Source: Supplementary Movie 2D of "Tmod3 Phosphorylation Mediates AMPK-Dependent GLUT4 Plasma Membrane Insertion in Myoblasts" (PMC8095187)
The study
The authors use cultured L6 rat myoblasts to test whether Tmod3, a protein that caps actin filaments, takes part in the response to the energy-sensing kinase AMPK, including actin organisation and delivery of the glucose transporter GLUT4 to the cell surface.

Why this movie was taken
It is one of a set comparing Tmod3 versions with and without AICAR, a drug that activates AMPK. Endogenous Tmod3 is knocked down by shRNA and replaced with Tmod3-S25A, in which serine 25, a candidate AMPK site, is changed to alanine so it cannot be phosphorylated. The cell stably expresses Lifeact-tdTomato, which labels F-actin (shown in greyscale). Cells were serum starved for 2 h; 2 mM AICAR was added at time zero. TIRF microscopy shows only about the lowest 200 nm of the cell, near the coverslip. Single panel, 121 frames, one every 15 s for 30 min. Scale bar 10 µm. The white square marks a representative region of interest at the cell edge, used for intensity measurement.

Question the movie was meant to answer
What, if anything, happens to F-actin at the edge and ventral surface of this cell over 30 min in AICAR?

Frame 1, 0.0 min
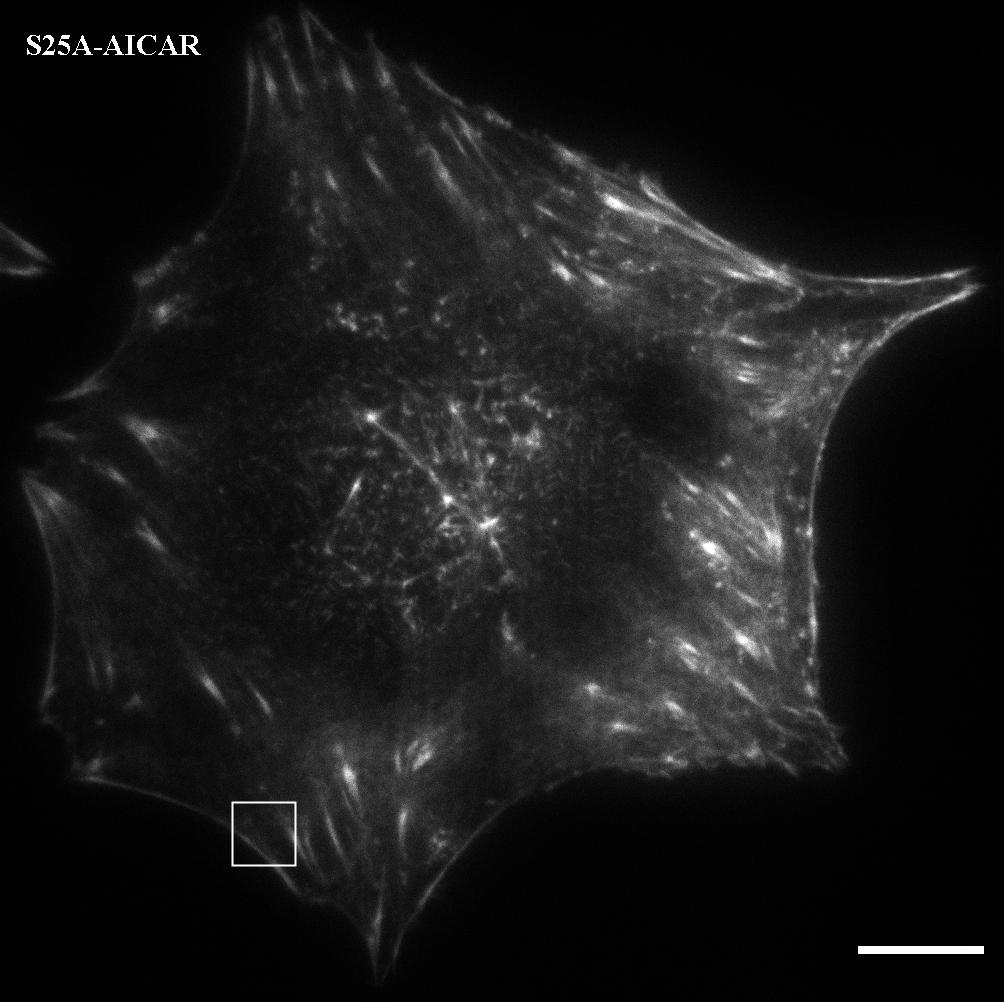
This L6 myoblast is strongly adherent and under tension, with its actin still in the serum-starved state, since AICAR has only just been added. Stress fibres, contractile actin-myosin bundles, pull on integrin adhesions. Those near the periphery appear as short, tapered streaks, probably where the fibres dip to adhesions within TIRF range. Between anchored corners the edge bows inward, lined by a thin actin cable, as expected when contractility pulls on an edge held at few points. The boxed region lies on one such quiet arc. One corner is drawn out into a long pointed extension, whose two edges carry bright actin right to their tips; the serrated corner across the next concave edge bears a fine network of short spikes instead. Beneath the cell centre, a fine cortical meshwork carries puncta and star-like nodes joined by thin bundles, and sparser short rods reach into the dim zone around it.

Tmod3 caps filament pointed ends, slowing subunit loss and gain there, particularly on tropomyosin-coated filaments [PMC4354152]. AICAR enters cells and is converted to ZMP, an AMP mimic that activates AMPK. In muscle cells, cortical actin remodelling helps GLUT4 vesicles reach the plasma membrane. If AMPK acts on actin by phosphorylating Tmod3 at serine 25, this cell, relying on S25A, should respond weakly. Edge actin that still builds up would point to other routes or residual endogenous Tmod3. One frame cannot show turnover, so this is the baseline.

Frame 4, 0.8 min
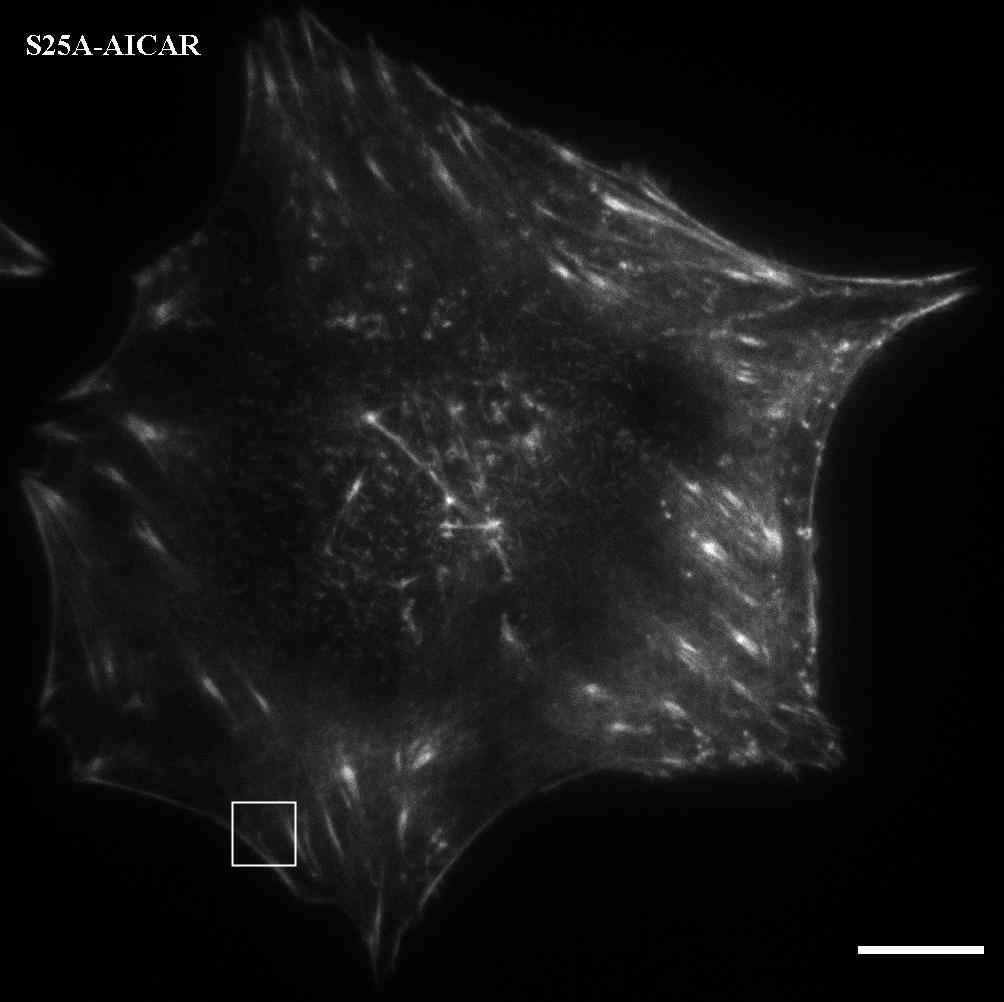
The cell's fast-turning-over actin is already rearranging, and one of its anchored corners has begun to give way. At the long pointed extension, the bright actin along both edges draws back by about 1 µm in 45 s, leaving faint tails at the tips that are probably retraction fibres. Tension already stored in the cell would do this once the outermost adhesions weaken. Elsewhere the stress fibres and their anchored ends keep their places, so this is a local yielding.

Beneath the centre, the fine cortical meshwork thins over 45 s and a short, straight bundle emerges between two nodes beside the star. Myosin may be drawing loose filaments into bundles as others disassemble, although slight overall dimming, from bleaching or a small focus change, could exaggerate the thinning. Small actin puncta also become more distinct along the concave edge between the extension and the serrated corner, and within that corner. They are probably short-lived branched-actin patches, perhaps at endocytic sites or tiny ruffles; Lifeact alone cannot tell which.

The boxed arc shows no build-up. ZMP usually takes minutes to accumulate, so these changes more likely reflect basal turnover or the disturbance of adding drug than AMPK signalling.

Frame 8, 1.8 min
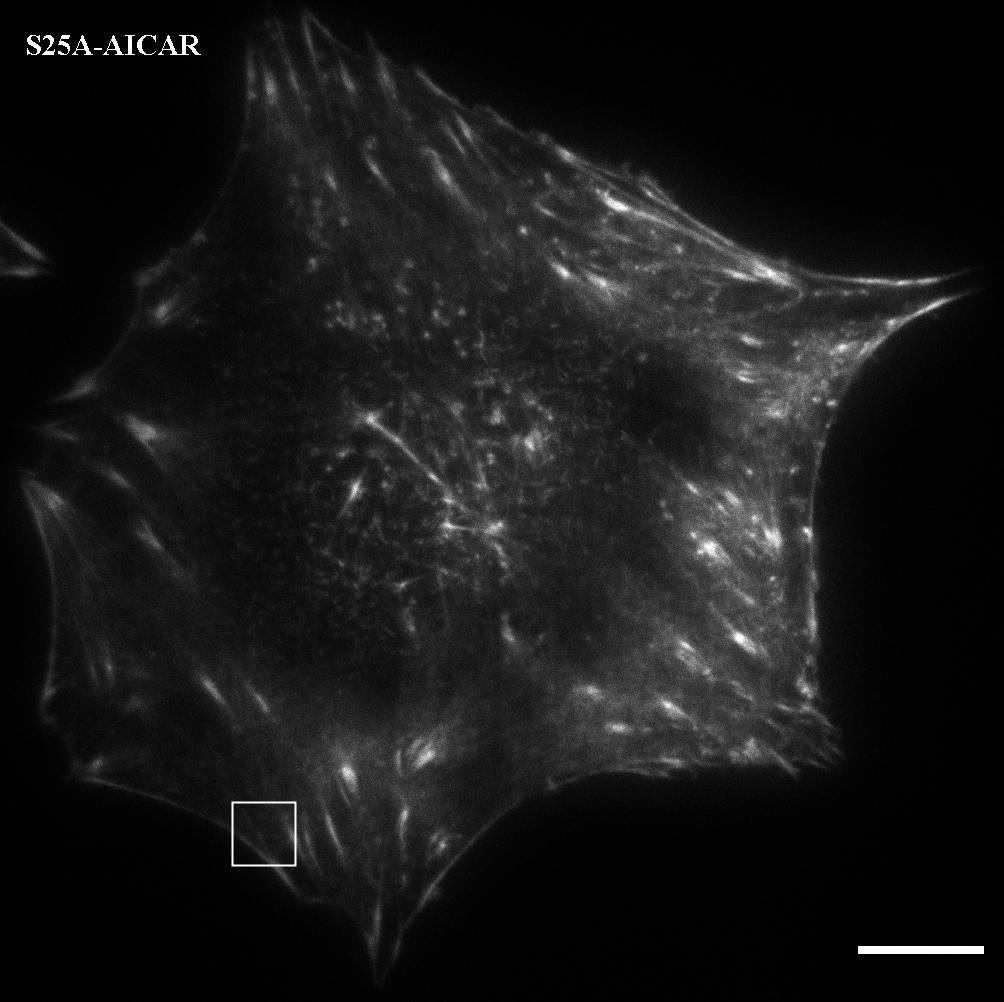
The cell keeps drawing in its long extension while it recycles its fine cortical actin; its other anchored stress fibres stay put. The extension loses almost another 1 µm in this minute, and both of its edges now trail thin threads beyond the bright actin. The membrane therefore stays tethered at the old tips while the load-bearing bundles slip back.

Several of the small patches along the concave edge and in the serrated corner fade within a minute, although one mid-edge patch persists and only dims near the end, and another grows where the edge meets the corner. That turnover fits brief branched-actin assembly followed by disassembly, but Lifeact cannot show whether endocytosis drives it. In the corner, short parallel spikes stand out more clearly while their tips gain little ground, so filaments are probably being bundled there without sustained protrusion.

Beneath the centre, the fine meshwork is dense again below the star, so its earlier thinning looks like a reversible fluctuation. The short bundle joining the two nodes dips at about 1.3 min and recovers within half a minute; the longer bundle survives, suggesting stronger crosslinking or tension.

The boxed arc still gains no actin. Under two minutes into AICAR, this remains probable basal turnover and cannot yet test the S25A mutation.

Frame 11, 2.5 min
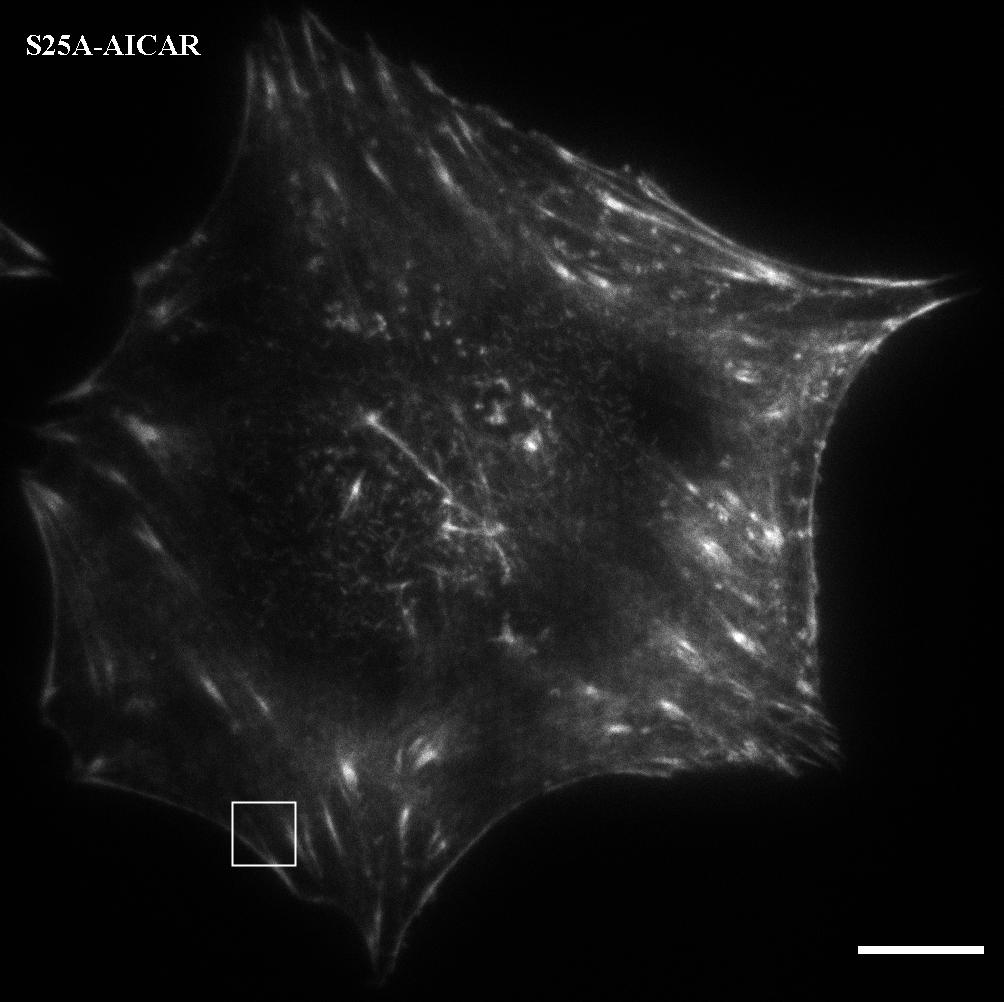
The cell's central cortical actin is gathering into a more connected network of nodes, while its long extension goes on retracting and its other adhesions hold their positions. The short bundle beside the star persists and now spans clearly between its nodes, with a second arm trailing from one of them. Nearby, diffuse actin resolves into discrete clumps around a dim centre, and a separate node toward the lower margin sprouts short arms over about 30 s. Such asters could form by formin- or Arp2/3-driven assembly at a focus, or by myosin pulling filaments together; Lifeact cannot separate these.

The extension has now lost about 2.5 µm since AICAR was added, at close to 1 µm per minute, and the two threads lengthen as its actin withdraws. A pace this steady fits adhesions slipping or peeling under tension better than one sudden release. Small patches reappear along the concave edge near the base of the extension, and the persistent mid-edge patch now reaches inward as a short bar. The edge itself does not advance, which suggests local assembly without protrusion.

The boxed arc remains thin and unenriched. At 2.5 min, these local changes still fit basal remodelling and say little about S25A.

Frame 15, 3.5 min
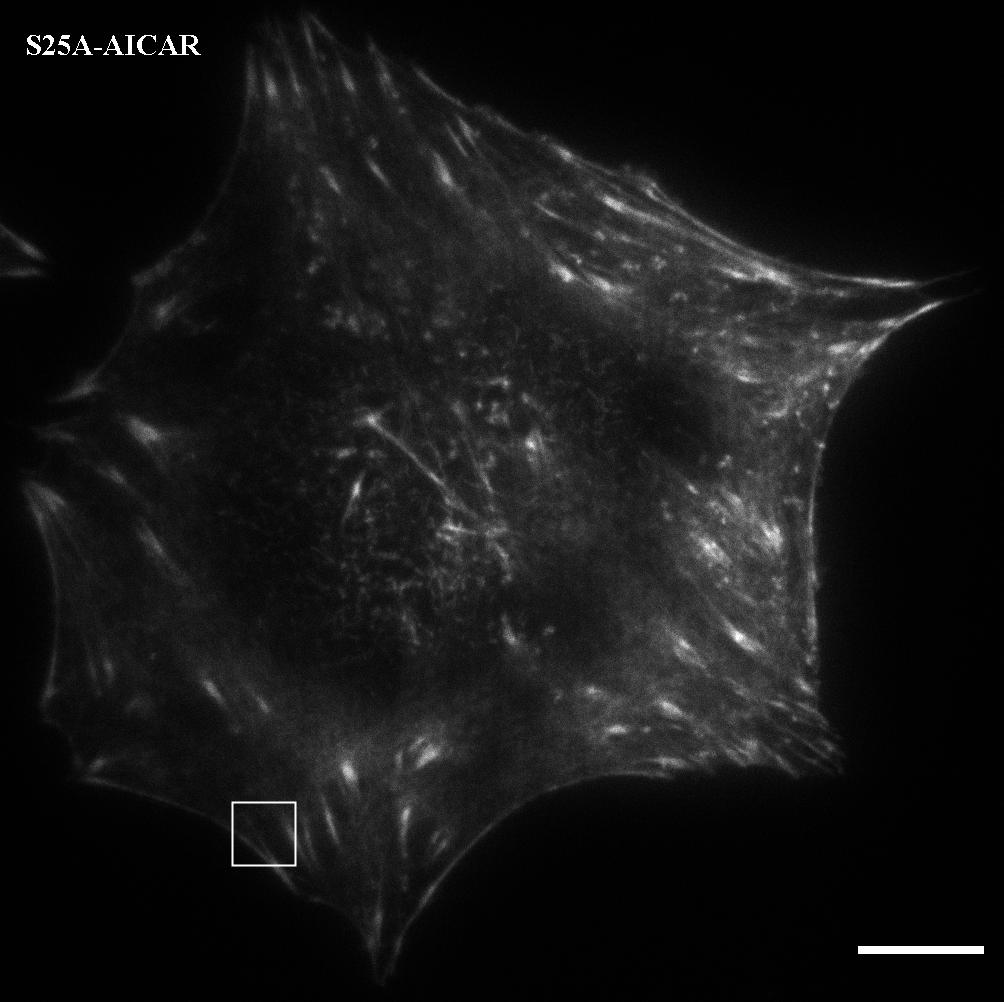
The cell is dismantling several of the actin foci it had just gathered and redistributing filaments into thinner bundles and meshwork. The lower node loses its side arms within about 30 s and shrinks to a comma-shaped remnant, while the ring of clumps above the star dims and breaks up. Over the same minute, fine straight bundles running up from the star become clearer and the long bundle looks thinner. The network at 2.5 min was therefore a passing arrangement rather than the start of steady consolidation. Severing by cofilin and pulling by myosin could both contribute, though slight overall dimming makes losses look larger.

Bright puncta among the adhesions near the concave edge vanish by about 3 min, and the mid-edge bar fades, leaving a smoother cable there. Such short lifetimes fit transient branched actin. The stress fibres between them barely shift, by about 0.2 µm since the start, so most anchorage and tension persist. The extension is the exception: it has withdrawn by about 3 µm since the start, and its two edges now end well short of the threads that mark their former tips.

The boxed arc still shows no clear actin gain, so there is no sign yet of an edge response to AICAR.

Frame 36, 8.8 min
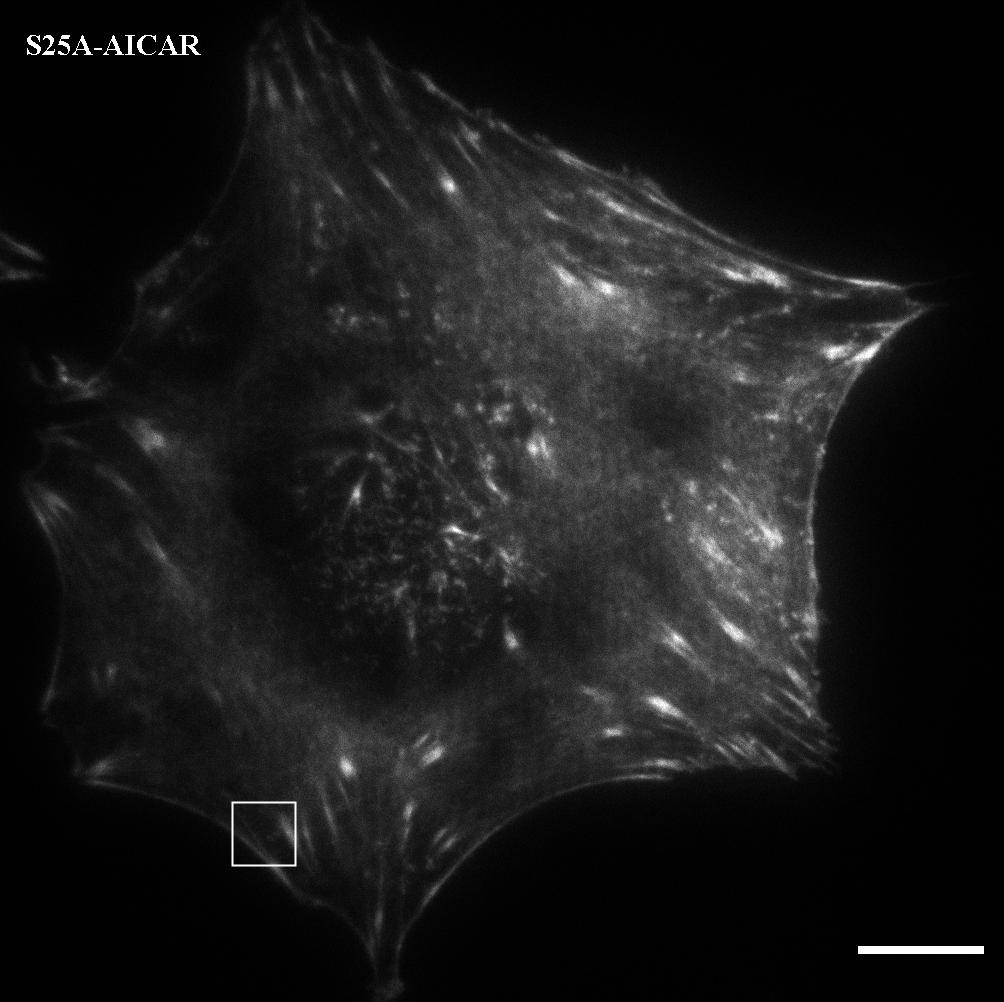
The cell starts to remodel its anchored frame as well as its cortex. The long extension retracts a further 1-2 µm and stops at about 7 min, some 4-5 µm short of where it began, with a web of thin actin joining its two edges and a faint thread beyond each that is probably a retraction fibre. Actin at its base stays bright, so tension is probably now borne there. Most other adhesion-linked streaks are creeping toward the cell centre, typically about 0.5 µm since the start and more near the serrated corner. In other cells such inward sliding of adhesions follows a local rise in traction [PMC11217342]; here it suggests contractility is slowly outpulling the grip.

Protrusion appears elsewhere. From about 6 min the narrow pole beyond the boxed arc grows a small ruffled cap that pushes outward, and a tight corner opposite the extension becomes a tuft of ruffled actin late in the interval, suggesting local branched assembly.

Beneath the centre, the once-persistent long bundle fades and breaks up. A diffuse signal gradually rises between centre and periphery. It could be fine cortical actin, unbound Lifeact or membrane settling closer to the coverslip; a focus change could also contribute.

In the box, an adhesion streak becomes more prominent as it slides inward from the box border, but the edge cable gains no clear actin. AMPK could be active by now, yet these scattered changes cannot be assigned to it without controls.

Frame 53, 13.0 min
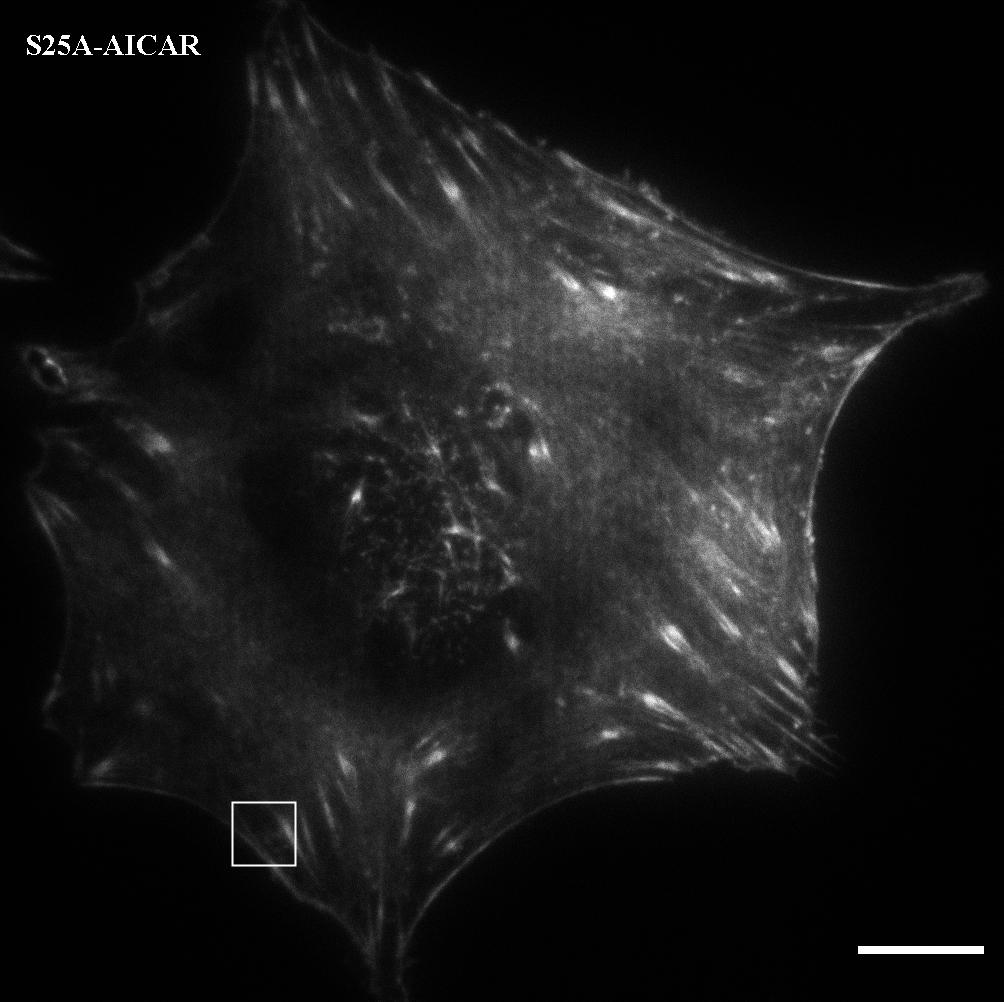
The cell now protrudes at several corners while adhesions elsewhere keep creeping inward. The long extension pushes back out from about 10.5 min, at up to nearly 3 µm per minute, ending as a blunt process roughly 5 µm beyond its retracted tip and close to its original reach. It first ruffles, then fills the gap between the two threads left behind, so remaining attachments probably guided regrowth. The retraction was therefore reversible. Actin at the extension's base dims meanwhile, perhaps because the adhesion there is turning over or carrying less load. The ruffled pole beyond the boxed arc advances past the imaged area by about 10 min.

On the side opposite the extension, the ruffled tuft rounds into a small actin ring enclosing two dark centres, clear by 12 min. It could be a folded ruffle or macropinocytic cup; no uptake is shown.

The stress fibres slide on, typically 0.9 µm inward since the start, and in the serrated corner the fine network has given way to straighter parallel bundles, as expected under sustained pull. Beneath the centre, the star-like bundles on one side fade and the meshwork becomes more compact and interlinked around the persistent node.

The boxed arc still gains no actin. S25A evidently permits local protrusion, but nothing yet indicates an edge-wide response to AICAR.

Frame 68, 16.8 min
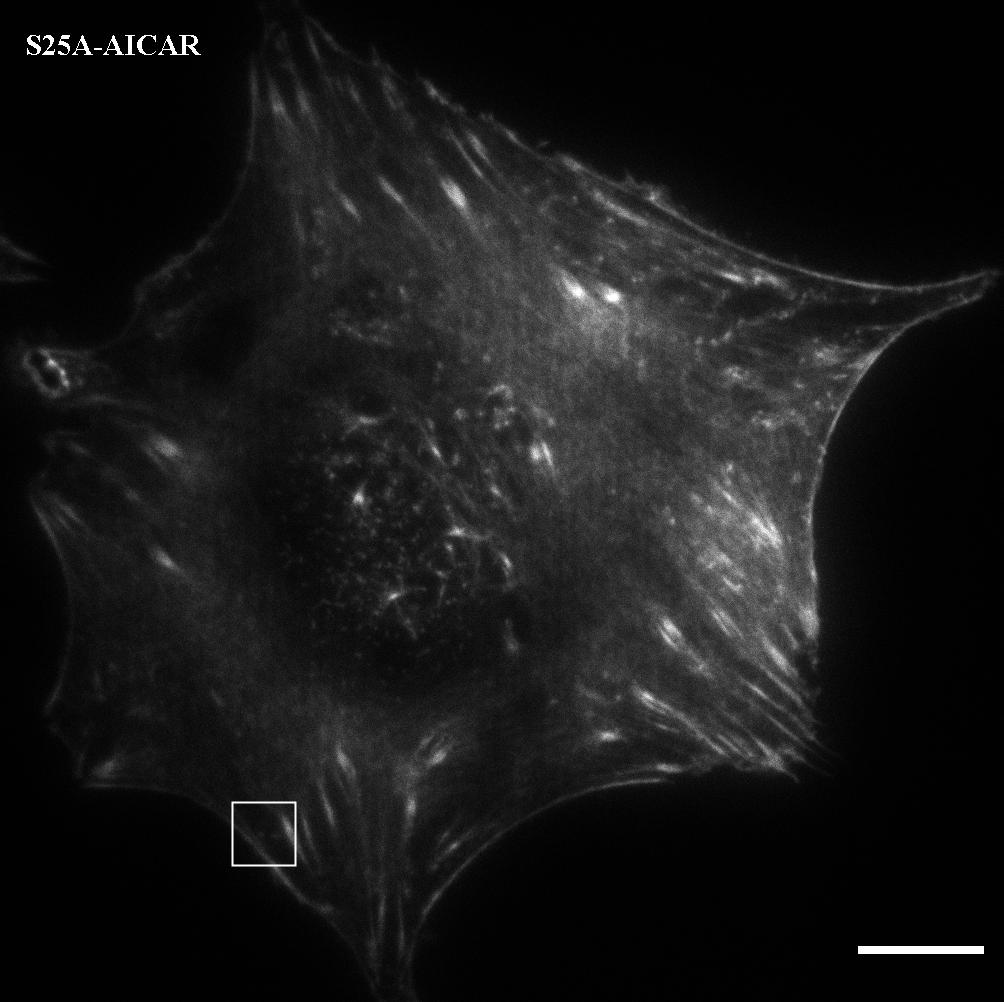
The cell keeps reworking its ventral actin while its adhesions go on sliding slowly toward the centre, now typically about 1 µm from where they began and about 2 µm or more near the serrated corner. Beneath the centre, the compact, interlinked meshwork loosens: many links between nodes are lost, leaving scattered puncta, while thin parallel filaments appear beside it from about 15 min and a small aster grows toward its lower side. Filaments are probably being severed in one place and bundled in another, so the earlier compaction was again temporary.

Between the stress fibres behind the concave edge, a patch of cortical actin becomes brighter and clumpier, most clearly after 15.5 min. Local assembly or closer membrane contact could explain this; the edge beside it does not advance.

The regrown extension gains little further ground, about half a micrometre, and is again edged by a continuous thin cable on each side, so it is becoming load-bearing rather than ruffling. The opposite ring keeps both dark centres open while the wall nearer the cell thickens, which argues against a rapid macropinocytic closure.

The boxed cable remains thin. By nearly 17 min, AICAR has produced no visible edge-wide build-up. That would fit S25A blunting the response, but a flat edge in one cell cannot show it.

